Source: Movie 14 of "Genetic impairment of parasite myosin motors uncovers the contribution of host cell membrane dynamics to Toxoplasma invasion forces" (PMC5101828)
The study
The authors film Toxoplasma tachyzoites, a parasite stage that invades cells, as they interact with cultured mammalian cells. They compare parasites with myosin A, a motor thought to provide the force for invasion, with mutants lacking it or other myosins.

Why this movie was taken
It follows a tachyzoite lacking myosin A (ΔMyoA) in contact with a human U2OS osteosarcoma cell, with host membrane and actin imaged together. The host cell transiently expresses PDGFRTM-GFP, a plasma membrane reporter, and mCherry-actin. Panels, left to right: transmitted light (DIC); the channel labelled FM in green, presumably the membrane reporter (the label is not explained); the channel labelled Actin in red; and an overlay in which FM is green and actin red. The single-channel fluorescence panels are shown in grey. Live spinning-disk microscopy. The clock (min:s) runs from 00:00 to about 34:17. Scale bar 5 µm. More than one parasite is in view; the caption does not say which to follow.

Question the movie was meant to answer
How do the parasite's shape and position, and the host membrane and actin near it, behave over time?

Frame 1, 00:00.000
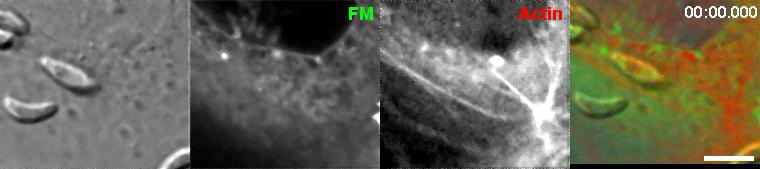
A Toxoplasma tachyzoite normally enters a cell by attaching with its apical pole, secreting proteins that build a ring-shaped junction with the host membrane, and pulling itself through that ring into a vacuole lined by infolded host membrane. Myosin A, working on parasite actin beneath the parasite's surface, is thought to supply the pull. These parasites lack it, so the experiment asks whether entry can still proceed and whether host membrane and cortical actin contribute, for example by protruding around the parasite.

At the start, the tachyzoites keep their firm crescent or spindle shape, which the cortical cytoskeleton maintains, and none shows the constriction that marks passage through a junction. One lies over the host cell beside a sharply bordered zone that is dark for the membrane reporter, another farther from it, and others are only partly in view. Actin signal continues, dimmer, across that zone, so it is probably the host nucleus rather than space outside the cell; short membrane-positive projections along its border may be surface folds or microvilli. Actin forms long bundles, some converging on a star-shaped node that is probably a contractile or adhesive focus of the host's own cytoskeleton, as it sits away from the two fully visible parasites. Neither of these is outlined by a distinct membrane cup or actin ring, so I see no clear host response yet. A single plane cannot show whether they are attached, merely resting, or already inside.

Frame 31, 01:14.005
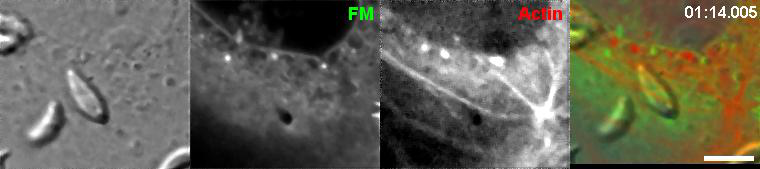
The tachyzoite nearer the probable nucleus has changed from moving over the cell to being held by one pole. In the first ten seconds it swings round and shifts away from the nucleus, so some motility probably remains without myosin A, although drift about a loose attachment could contribute. The leading pole is then drawn out to a fine, slightly hooked tip, the shape expected of the apical end. From about 25 seconds the parasite stays nearly in place, and a small gap opens and darkens at that tip in both the membrane reporter and actin. The unlabelled parasite is probably pushing host membrane and cortex aside there, as an indentation or the start of entry. The rest of its body casts no such shadow, suggesting that it lies above this plane with its probably apical pole tipped down; that tilt would also explain why the pole now looks blunter.

No bright actin ring or membrane cup surrounds the gap, and the body shows no clear constriction, so a junction is not established. The neighbouring tachyzoite pivots abruptly between about 49 and 59 seconds and blurs at one end, as expected of a loosely tethered, tilted cell. It makes no comparable gap.

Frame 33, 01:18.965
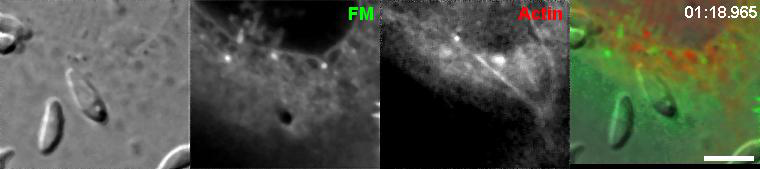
The tachyzoite held at its inward pole stays in place, and the gap there persists in the membrane reporter, so the host surface is still displaced around that pole. The parasite's body shows no clear constriction and no membrane cup climbs its sides, leaving indentation and early entry both possible.

The host's star-shaped actin node and long bundles fade within five seconds, and much of the actin signal deeper in the cell drops to black. This is probably a shift in focus, perhaps with a change in display contrast, rather than disassembly: the parasites' outlines also change in transmitted light, while the membrane pattern stays similar. If the plane rose, it would have left bundles near the cell's base. Actin around the gap can no longer be judged, so its loss there is not evidence of a host response. The neighbouring tachyzoite now appears as a complete, sharp spindle, through refocusing, settling flatter, or both, and still makes no gap.

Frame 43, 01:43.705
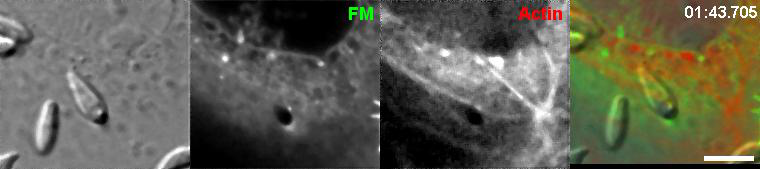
The host's star-shaped actin node and long bundles reappear within five seconds at the end of the interval, together with sharper membrane detail. This supports refocusing over disassembly and shows that the actin scaffold was intact throughout.

The held tachyzoite stays anchored and keeps its teardrop outline without a visible constriction. Its pole still excludes host material, now leaving matching holes in actin and the membrane reporter. Membrane signal is brighter along the far side of the hole, perhaps a fold or wall pushed up by the parasite, but no comparable actin rim surrounds it. Cortical displacement remains better supported than junction formation or actin recruitment.

The neighbouring tachyzoite swings its free end out between about 1:19 and 1:29, then returns, while its other end barely moves. It is probably tethered by that end, with flow or residual motility moving the rest.

In the defocused plane, host signal survives mainly around the dark zone, as expected if the cell is thickest round its nucleus.

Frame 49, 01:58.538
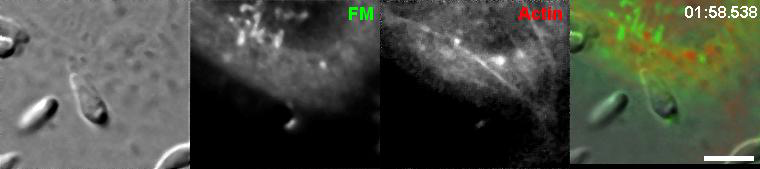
The host plasma membrane forms a raised fold against the anchored pole of the held tachyzoite. For the first ten seconds little changes there: the pole still excludes host membrane and actin, with brighter membrane along its far side. Focus then jumps, apparently upward, leaving the thin host region around the pole dark, yet a compact membrane-reporter spot remains beside it, with a faint actin spot in the same place. Host material therefore probably rises above the surrounding surface, either pushed up passively or as a small active protrusion. The weak actin could be ordinary cortex or bleed-through. The parasite stays put without a visible constriction, so entry is still unproven.

The same jump reveals short, membrane-rich projections over the dark zone, probably microvilli on the upper surface. They lie on top of that zone, which strengthens the nucleus reading.

The neighbouring tachyzoite pivots progressively around one nearly fixed end, supporting a one-point tether.

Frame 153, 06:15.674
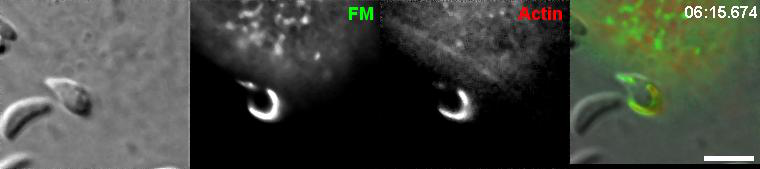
The host cell now builds an actin-rich membrane cup around the held tachyzoite, so my earlier options of passive folding and ordinary cortex no longer suffice. By 2:38 the small spot has become a thin crescent in both the membrane reporter and actin. It thickens and climbs both sides of the broad pole until about 4:45, then changes little in the membrane image. The actin crescent thins after about 5:20, but so does the basal bundle, so a rise in focus may explain that. Bleed-through alone is unlikely, because bright microvilli lack an equally bright actin match. Local actin polymerisation probably pushes the membrane outward. A separate membrane spot near the narrow end from about 3:18 lengthens into a strip by 4:15, with little actin, suggesting a second, thinner fold.

From about 3:10 the cupped pole also creeps, covering nearly 2 µm by 6:15 while the surrounding host surface stays put, so the cup and parasite move together rather than being pinned. The narrow end swings round, and the body looks shorter and broader, through bending, compression or tilt, without a clear ring-like constriction. The cupped pole was the fine, hooked end at first contact, so it is probably apical despite its present breadth.

The neighbour keeps pivoting, meets the narrow end, and gathers no cup, so the response is local.

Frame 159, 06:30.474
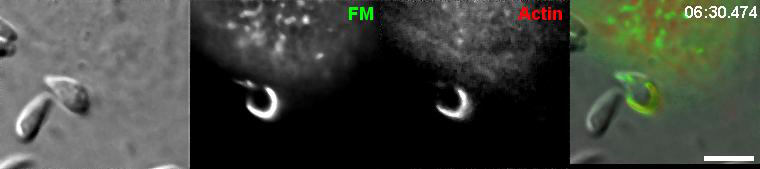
The host's cup holds the tachyzoite without visibly advancing. Its membrane and actin crescent keeps the same extent around the broad pole, the separate membrane strip stays along the narrow end, and the side between them remains uncovered. Such a bright actin coat is probably maintained by continuing turnover, with assembly no longer outpacing loss, although total intensity alone cannot distinguish that from a stable network. The held parasite neither moves deeper nor develops a ring-like constriction, so this is partial wrapping rather than demonstrated entry.

The neighbouring tachyzoite swings its free end round by about 2 µm in the first ten seconds, then nearly stops, while its other end stays against the held parasite. It goes from a curved crescent to a straighter, shorter profile, probably by rolling or tilting, though bending is possible. Residual motility or flow could drive this. The held parasite and cup barely shift, as expected over fifteen seconds at their slow creep of roughly 0.6 µm per minute, so the swinging neighbour does not drag them. The neighbour still gathers no host membrane or actin.

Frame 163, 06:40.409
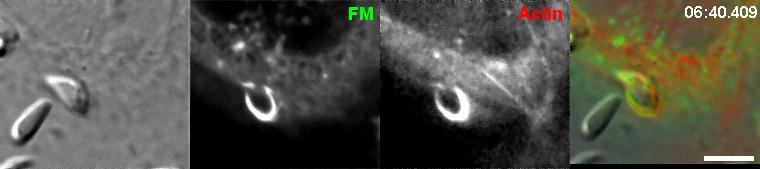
The host's cup proves to be a deep wall around the held tachyzoite, not just a crescent on its upper side. Focus drops within this interval, reaching the actin image about five seconds before the membrane image, so the sudden return of a straight actin bundle and a bright actin patch is not new assembly. In the lower plane, the membrane and actin arms run farther towards the narrow end and almost enclose the parasite profile, and the host surface now reaches the cup. My earlier description of partial wrapping therefore underestimated its extent, and the membrane strip may be part of the same wall. One plane cannot show whether it also closes above or below.

The parasite neither shifts nor constricts, so internalisation remains unproven. The microvilli give way to a dark oval in both channels, supporting the nucleus reading. The neighbour swings its free end inward and back, still loosely tethered and without a cup.

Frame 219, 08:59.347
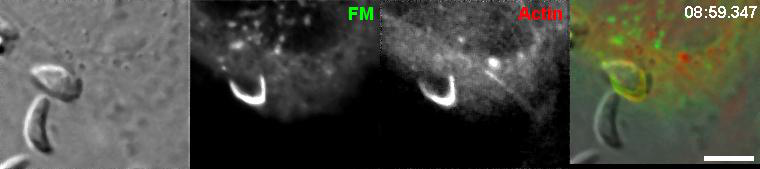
The host's cup and the held tachyzoite keep creeping together. Between about 6:40 and 8:59 they travel roughly 2 µm more along the border of the thicker host region, at much the same pace as before, while the basal actin patch and straight bundle stay put, ruling out stage drift. The narrow end leads and the cup trails, so cortical actin is probably pushing from behind. Residual parasite motility or movement of the underlying cortex could also carry both.

The cup opens as it travels. By 7:25 the membrane hook near the narrow end has broken up into faint specks, and the near-ring has become a U around the broad pole, still rich in membrane and actin. The wall has probably receded or tilted with the turning parasite, though a small focus change could contribute. No ring-like constriction appears, so entry remains unproven.

The neighbour swings round by 7:05, then nearly rests, still touching the held parasite and uncupped.

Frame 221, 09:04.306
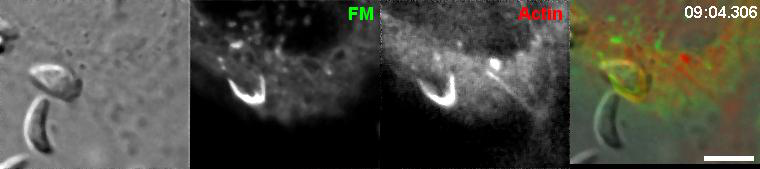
The host's cup keeps its open U shape around the broad pole of the held tachyzoite over these five seconds, and neither parasite visibly moves or changes shape. What changes is the plane sampled. The straight actin bundle appears longer and clearer, the bright actin patch beside it sharpens, and the membrane reporter shows more of the host surface and fewer isolated microvillus-like spots. All of this shifts together within one step, so a small drop in focus is far more likely than new actin assembly.

The lower view helps with the last interval: the basal bundle is in sight much as it was at 6:40, yet the near-complete wall seen then does not return. This makes real recession or tilting of the wall more likely than focus alone, although the depths may not match exactly. The membrane and actin arms still coincide, so the cup remains an actin-supported fold. With no constriction and an uncovered narrow end, entry is still unproven.

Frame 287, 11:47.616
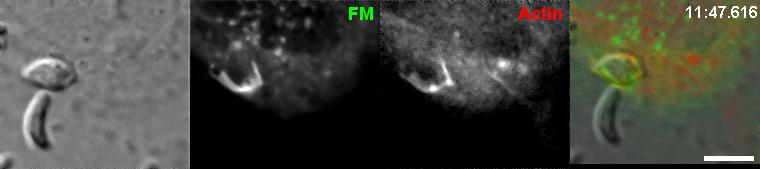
The host's cup briefly forms a small round compartment in its base, directly at the tip of the held tachyzoite's cupped pole. It begins as a notch at 9:14–9:29, and by 9:34 membrane surrounds a gap about 0.7 µm wide, with bright actin round it. It is sharpest around 9:58–10:23, flattens by 10:53 and has left this plane by about 11:22. One plane allows two main readings. It may be the mouth or cross-section of a membrane tunnel running down beneath the parasite's apex; in sister films of this mutant, such tunnels look like rings when seen end-on. Or it may be a macropinosome, a fluid-filled pocket made when an actin-driven fold closes on itself. Its position at the probably apical tip favours a tunnel.

The cup then changes from a smooth U to an angular corner with thin, spread arms. Actin becomes thinner and patchier along the outer arm while membrane stays continuous, suggesting local actin loss, though the basal bundle's temporary dimming warns of focus changes. That bundle stays put as the corner shifts about 1.5 µm towards the probable nucleus, so the cup is still being moved or remodelled. The tachyzoite turns within it, its cupped end looking more pointed, as expected of an apical pole. No constriction appears, and the neighbour stays almost still.

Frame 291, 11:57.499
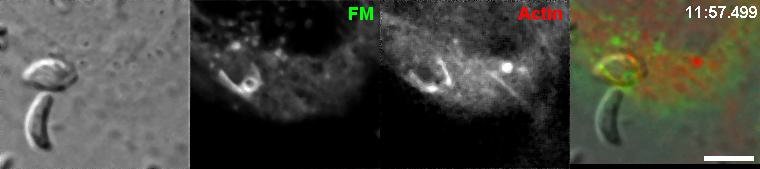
The host cell holds a round, membrane-lined compartment at the base of its cup, just below the plane followed earlier. Focus drops at 11:52, when the basal actin bundle lengthens and the probable nucleus darkens sharply, and a complete ring of membrane reporter appears, about 1.5 µm across with a lumen near 0.7 µm. It stays visible at 11:57 as focus partly returns and the cup's corner reappears beside it, so it lies in or under that corner. The compartment at 9:34–11:22 had the same size and place, so it probably sank out of plane rather than collapsing, although a second one could have formed.

A structure that lies at the parasite's probably apical tip and persists at a lower depth fits a membrane tunnel extending beneath that tip, cut across, with its lumen open to the outside or holding parasite. Its lumen excludes actin, and no bright actin shell matches the ring. Macropinosomes also shed their actin coat after sealing in other cells (PMC8590015), so a closed, fluid-filled pocket remains possible, as does a narrow pleat.

Neither tachyzoite moves or constricts, so the held parasite's entry remains unproven.

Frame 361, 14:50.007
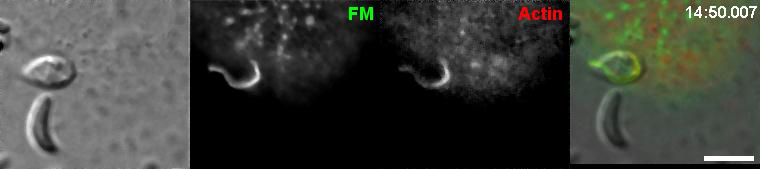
The host rebuilds the cup's base as a continuous wall around the held tachyzoite. At 12:27 a small gap still marks the membrane compartment, with bright actin beside it; by 12:51 the gap is gone and actin and membrane run unbroken through the corner. The tunnel or pocket may have collapsed, merged with the cup membrane, or sunk below this plane again. Its loss here does not decide between these: it was also missing by 11:22, only to reappear when focus dropped.

The angular base then rounds into a smooth curve against the parasite. Actin persists there for two minutes, so the cup is still supported, probably by continuing turnover. By 14:50 the outer arm's free end curls outward at the parasite's opposite end, its membrane clearer than its actin, like a thin flexible fold. The basal bundle and patch fade while microvilli sharpen, so focus has probably risen and overall actin loss cannot be inferred.

Both tachyzoites stay nearly still and unconstricted: the held one is cradled, not demonstrably internalised.

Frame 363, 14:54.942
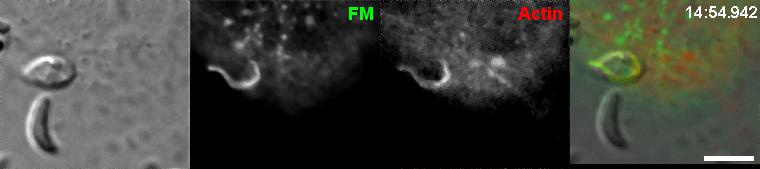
The host's cup holds the tachyzoite unchanged over these five seconds: its base stays a smooth, continuous curve of membrane and actin, and the outer arm still ends in the outward-curled free fold. Neither parasite moves or constricts, so the held one remains cradled, with entry unproven.

The basal actin patch and the straight bundle beside it return in a single step, while the membrane reporter shows more of the surrounding host surface. A drop in focus explains this better than new assembly, and supports reading their fading by 14:50 as a rise in focus. The bundle keeps its place, as expected of the host's own adhesive or contractile scaffold rather than a response to the parasite.

No ring or gap reappears at the cup's base, but the drop is smaller than the one at 11:52: only a short stretch of bundle returns and the cup's curve still dominates. The ring seen then could still lie below, so its fate stays open.

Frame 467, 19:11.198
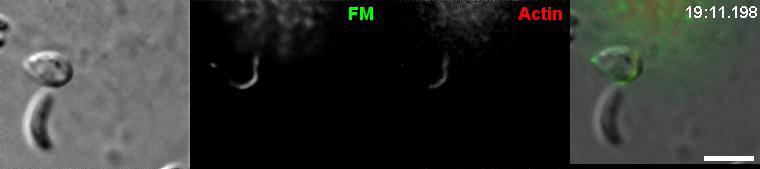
The host keeps a tall, actin-supported wall against the held tachyzoite's broad pole, while the outer arm reaching towards its pointed end thins out. The basal patch and bundle fade by about 16:18, then the surrounding host signal shrinks inward in both channels. This ordered loss suggests a slow upward focus drift, with bleaching probably contributing, though retraction of the thin host region cannot be excluded. The cup base outlasts that surface, so it probably rises well above it.

In the outer arm, actin is patchy by 17:02 while membrane still runs along most of it; by 19:11 little more than a membrane spot marks its tip. Actin loss may have left a flexible fold that then receded or tilted out of plane. At the base, the inward arm straightens and extends about 1 µm, so the wall is still being reshaped.

The tachyzoite turns slightly and looks broader, probably tilting, with no constriction. The neighbour barely moves and stays uncupped. I see no progress towards entry.

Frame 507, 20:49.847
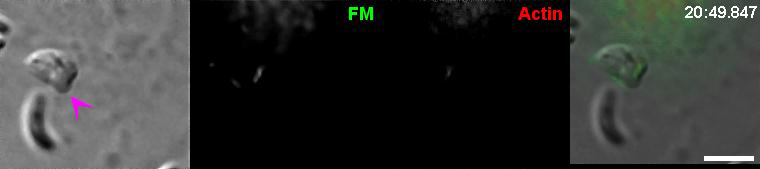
The held tachyzoite pushes a blunt bulge out of its broad, cupped end. From 20:35 the outline there stops being a smooth curve, and by 20:49 the bulge projects roughly 1 µm past the former contour. The neighbour's sharp outline barely changes, so refocusing alone does not explain the new shape. The rest of the body flattens and turns irregular, which is striking for a cell with a stiff cortex. The parasite's surface may be blebbing under mechanical stress, as sister films of trapped parasites show, or the body may be squeezing out of the cup.

The visible part of the cup opens at the same time. Its actin thins from about 19:26 to a small spot by 20:15 while the membrane stays a continuous curve; by 20:35 that curve has split, and by 20:49 two membrane remnants flank the bulge. Signal from the whole host surface fades in step, almost to nothing in actin, so the plane has probably drifted up to the cup's rim, with bleaching contributing. Whether actin support is truly lost, or a weak rim is being pushed apart, cannot be told here. No closed ring is visible, so the bulge does not demonstrate entry.

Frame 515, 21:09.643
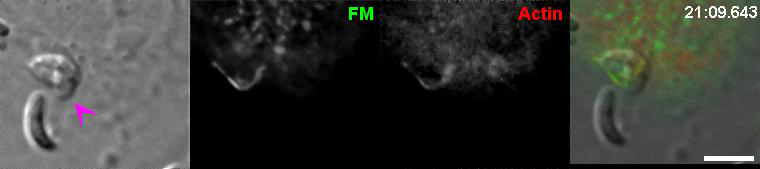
The host's cup stands below the plane sampled at 20:49. Focus drops by 20:54, bringing back the host surface and a continuous V of membrane and actin beneath the held tachyzoite's broad side. A cup this complete is unlikely to have been rebuilt in five seconds, so any opening at 20:49 was confined to its upper rim.

At this depth the cup's interior excludes actin, as expected if the parasite's body fills it. A dim gap bordered by membrane reporter shows inside the V until about 21:00; it could be what remains of the earlier ring, but it is no stronger than the mottling of the host surface. The point of the V rounds into a shallow U by 21:04 and the inward arm becomes distinct, though a slight rise in focus then could account for both.

The blunt bulge persists as a smoother, fainter lobe reaching beyond the membrane curve, set off from the granular body by a crease. A bleb of the parasite's own surface swelling past the rim fits best, because similar smooth lobes grow from trapped parasites in a sister film; the body spilling over a low part of the rim is an alternative. No ring or constriction appears, so entry remains unproven. The neighbour stays still and uncupped.

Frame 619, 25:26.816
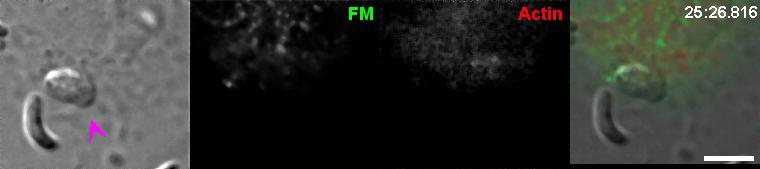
The host's cup gives way around the held tachyzoite, and the parasite loses its pointed, crescent form. Until about 22:55 a continuous curve of membrane and actin still separates the main body from the lobe. Actin then becomes patchy; by 24:02 the cup's middle is fading in both channels, by 24:42 mainly the outer arm remains, and by 25:26 little more than a small membrane spot. Local actin disassembly probably let the wall recede. Upward focus drift and bleaching may contribute, but the basal actin patch stays faintly visible.

The lobe becomes a broad, smooth cap, and its crease with the granular body weakens as the whole profile turns into an ovoid about 5 µm long, shifted roughly 1 µm away from the neighbour. A parasite surface bleb spreading over a failing cortex is probable, although tilting could also shorten the profile. The lobe carries no detectable membrane reporter, so it is probably not a host bleb. Absent reporter cannot exclude a vacuole, since Toxoplasma junctions act as a sieve that keeps out host membrane proteins (PMC3053350), but no constriction supports entry. The neighbour keeps its crescent, so the damage is local.

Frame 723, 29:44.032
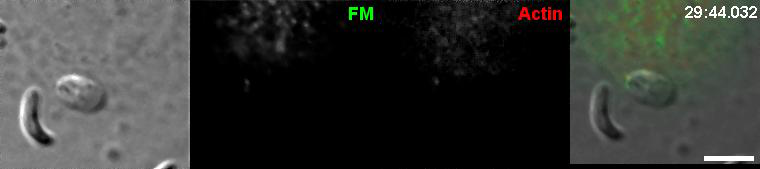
The host's cup shrinks to a last actin-supported fold at the end of the held tachyzoite nearest the neighbour. A curved membrane hook joins the spot there by 25:52, with matching actin from about 26:02, so more of the fold remains than the lone spot suggested. The basal actin patch brightens with it, making a focus change more likely than regrowth. The hook becomes a short line by 28:19 and a spot by 29:44. Fold retraction is probable, but the shrinking host signal shows that focus drift or bleaching contributes.

The remnant follows the parasite as it shifts roughly 1 µm away from the neighbour, opening a gap, so it probably still adheres to the parasite's surface.

The lobe's crease sharpens again and can be followed until about 27:20; from 27:35 body and lobe share a smooth oval outline. With its grainy, pitted interior, this fits lasting cortical damage and swelling better than tilting alone. Passing parasites at 28:59 barely displace it, suggesting that it remains attached. No constriction or renewed wrapping supports entry. The neighbour keeps its crescent.

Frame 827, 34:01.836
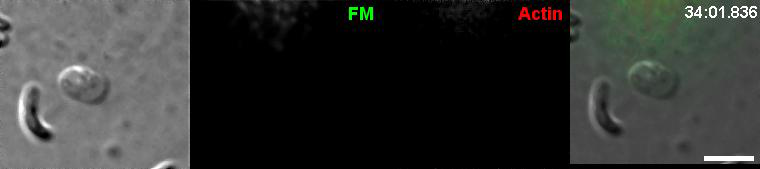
The last host fold disappears from the held tachyzoite, which finishes as a smooth, still oval with no visible host wrapping. The fold's membrane and actin spot slides about 0.5 µm along the parasite as it dims; its membrane is gone by about 31:18, while a speck of actin at the limit of detection lingers to about 31:50. The fold probably retracted or detached, but the remaining host signal also dwindles in both channels, so bleaching or focus drift could hide a surviving contact.

The parasite stays about 5 µm long and hardly shifts, so it is probably still attached. Its end nearest the neighbour, angular for most of the interval, rounds off by 34:01, and the dark interior pits soften. This comes some two minutes after the spot vanishes, so release from the fold is unlikely to be its direct cause. Continued cortical failure with swelling fits better, though slight tilting could contribute, and death cannot be judged without a viability marker.

The neighbour keeps its crescent and gathers no cup. No constriction ever appeared: this film supports an actin-driven host embrace that failed, not demonstrated entry.

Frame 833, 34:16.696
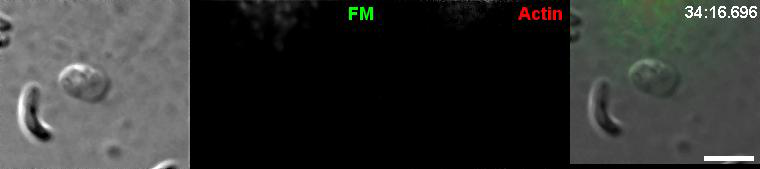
The held tachyzoite ends the film as a still, swollen-looking oval on the host, and neither parasite visibly moves or changes outline in these last fifteen seconds. Its rounded end stays rounded, so the loss of the angular shape persists, as expected of lasting cortical failure, although a stable tilt would look similar. The pits and curved outlines inside sharpen and soften from frame to frame, so the softening I noted at 34:01 was probably focus rather than internal change.

The host does not renew its cup. No membrane or actin spot returns beside the parasite, and the overlay shows only diffuse membrane-reporter haze reaching over it, without a rim. That haze is probably out-of-focus host surface, so a weak contact below this plane remains possible. The neighbour keeps its crescent, arguing against general deterioration of the parasites. The embrace remains failed and entry undemonstrated.

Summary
Toxoplasma normally enters through a ring-shaped junction, pulled by a force attributed to myosin A. Without that motor, one tachyzoite here stays attached to the host surface, probably by its apical pole, while the host cell's response dominates. From about 0:25 that pole displaces host membrane and actin. From about 2:00 to 2:38 an actin-rich membrane fold rises, becoming a cup by 4:45–6:15 and a near-enclosing wall at 6:40. Host actin assembly probably drives it. From about 3:10 to 8:59 parasite and cup creep together nearly 4 µm. The cup then opens, shows a round membrane ring at the parasite's tip (9:34–12:27, moving in and out of focus), and smooths its base by 14:50. Its outer arm fades by 19:11. From 20:35 the parasite bulges from its cupped end, although a continuous cup base reappears in a lower plane at 20:54. Between 22:55 and 25:26 most of the cup disappears from view; the last fold's membrane is gone by about 31:18 and its actin by 31:53. The parasite ends as a pitted, swollen-looking oval; its uncupped neighbour keeps its crescent. Focus drift and probable bleaching blur the timing of these losses.

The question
Partly answered. The held tachyzoite pivots, creeps with its cup and later shifts slightly, but never visibly advances through a constriction. Its spindle shape (00:00) becomes short and broad (6:15), bulges (20:35 onward, where the authors' arrowhead points), then becomes oval (25:26–34:16). Host membrane and actin respond together and locally: the cup forms from about 2:00 to 6:15, nearly surrounds the parasite at 6:40, is remodelled through 14:54, and is lost from view by 31:53. This supports stalled, actin-supported wrapping, not demonstrated entry. Single planes, changing focus, no junction or viability marker, and no control parasite in this film leave internalisation, parasite death and the role of myosin A unresolved.

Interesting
First, the parasite bulges while the cup base persists. The lobe is smooth and creased off from the granular body, like the surface bleb on a trapped parasite in a sister film. Host compression may breach the stiff cortex, or an already failing parasite may provoke wrapping. I am moderately confident that this is a bleb, less in the cause. Imaging a parasite cortex marker and a viability dye, with acute inhibition of host actin or myosin II, would test this.

Second, a membrane ring with an actin-poor lumen sits at the cupped tip (clearest at 9:58–10:23 and 11:52–11:57). In a sister film of the same mutant with the same reporter, a host membrane tunnel beneath the apex looks like a ring end-on, so this is probably such a tunnel in cross-section. A macropinosome or pleat is possible; confidence is low to moderate. Z-stacks would show a tube or a sphere, and fluid dextran would show whether it is sealed.

Third, only the held parasite gathers a cup, although its neighbour touches it and lies close to the same host. Wrapping may need a parasite-made adhesion or an aborted junction, not mere proximity. The local response is clear, its trigger speculative, since the neighbour may barely contact the host. A RON junction marker, secretion mutants and adhesive beads would test this.

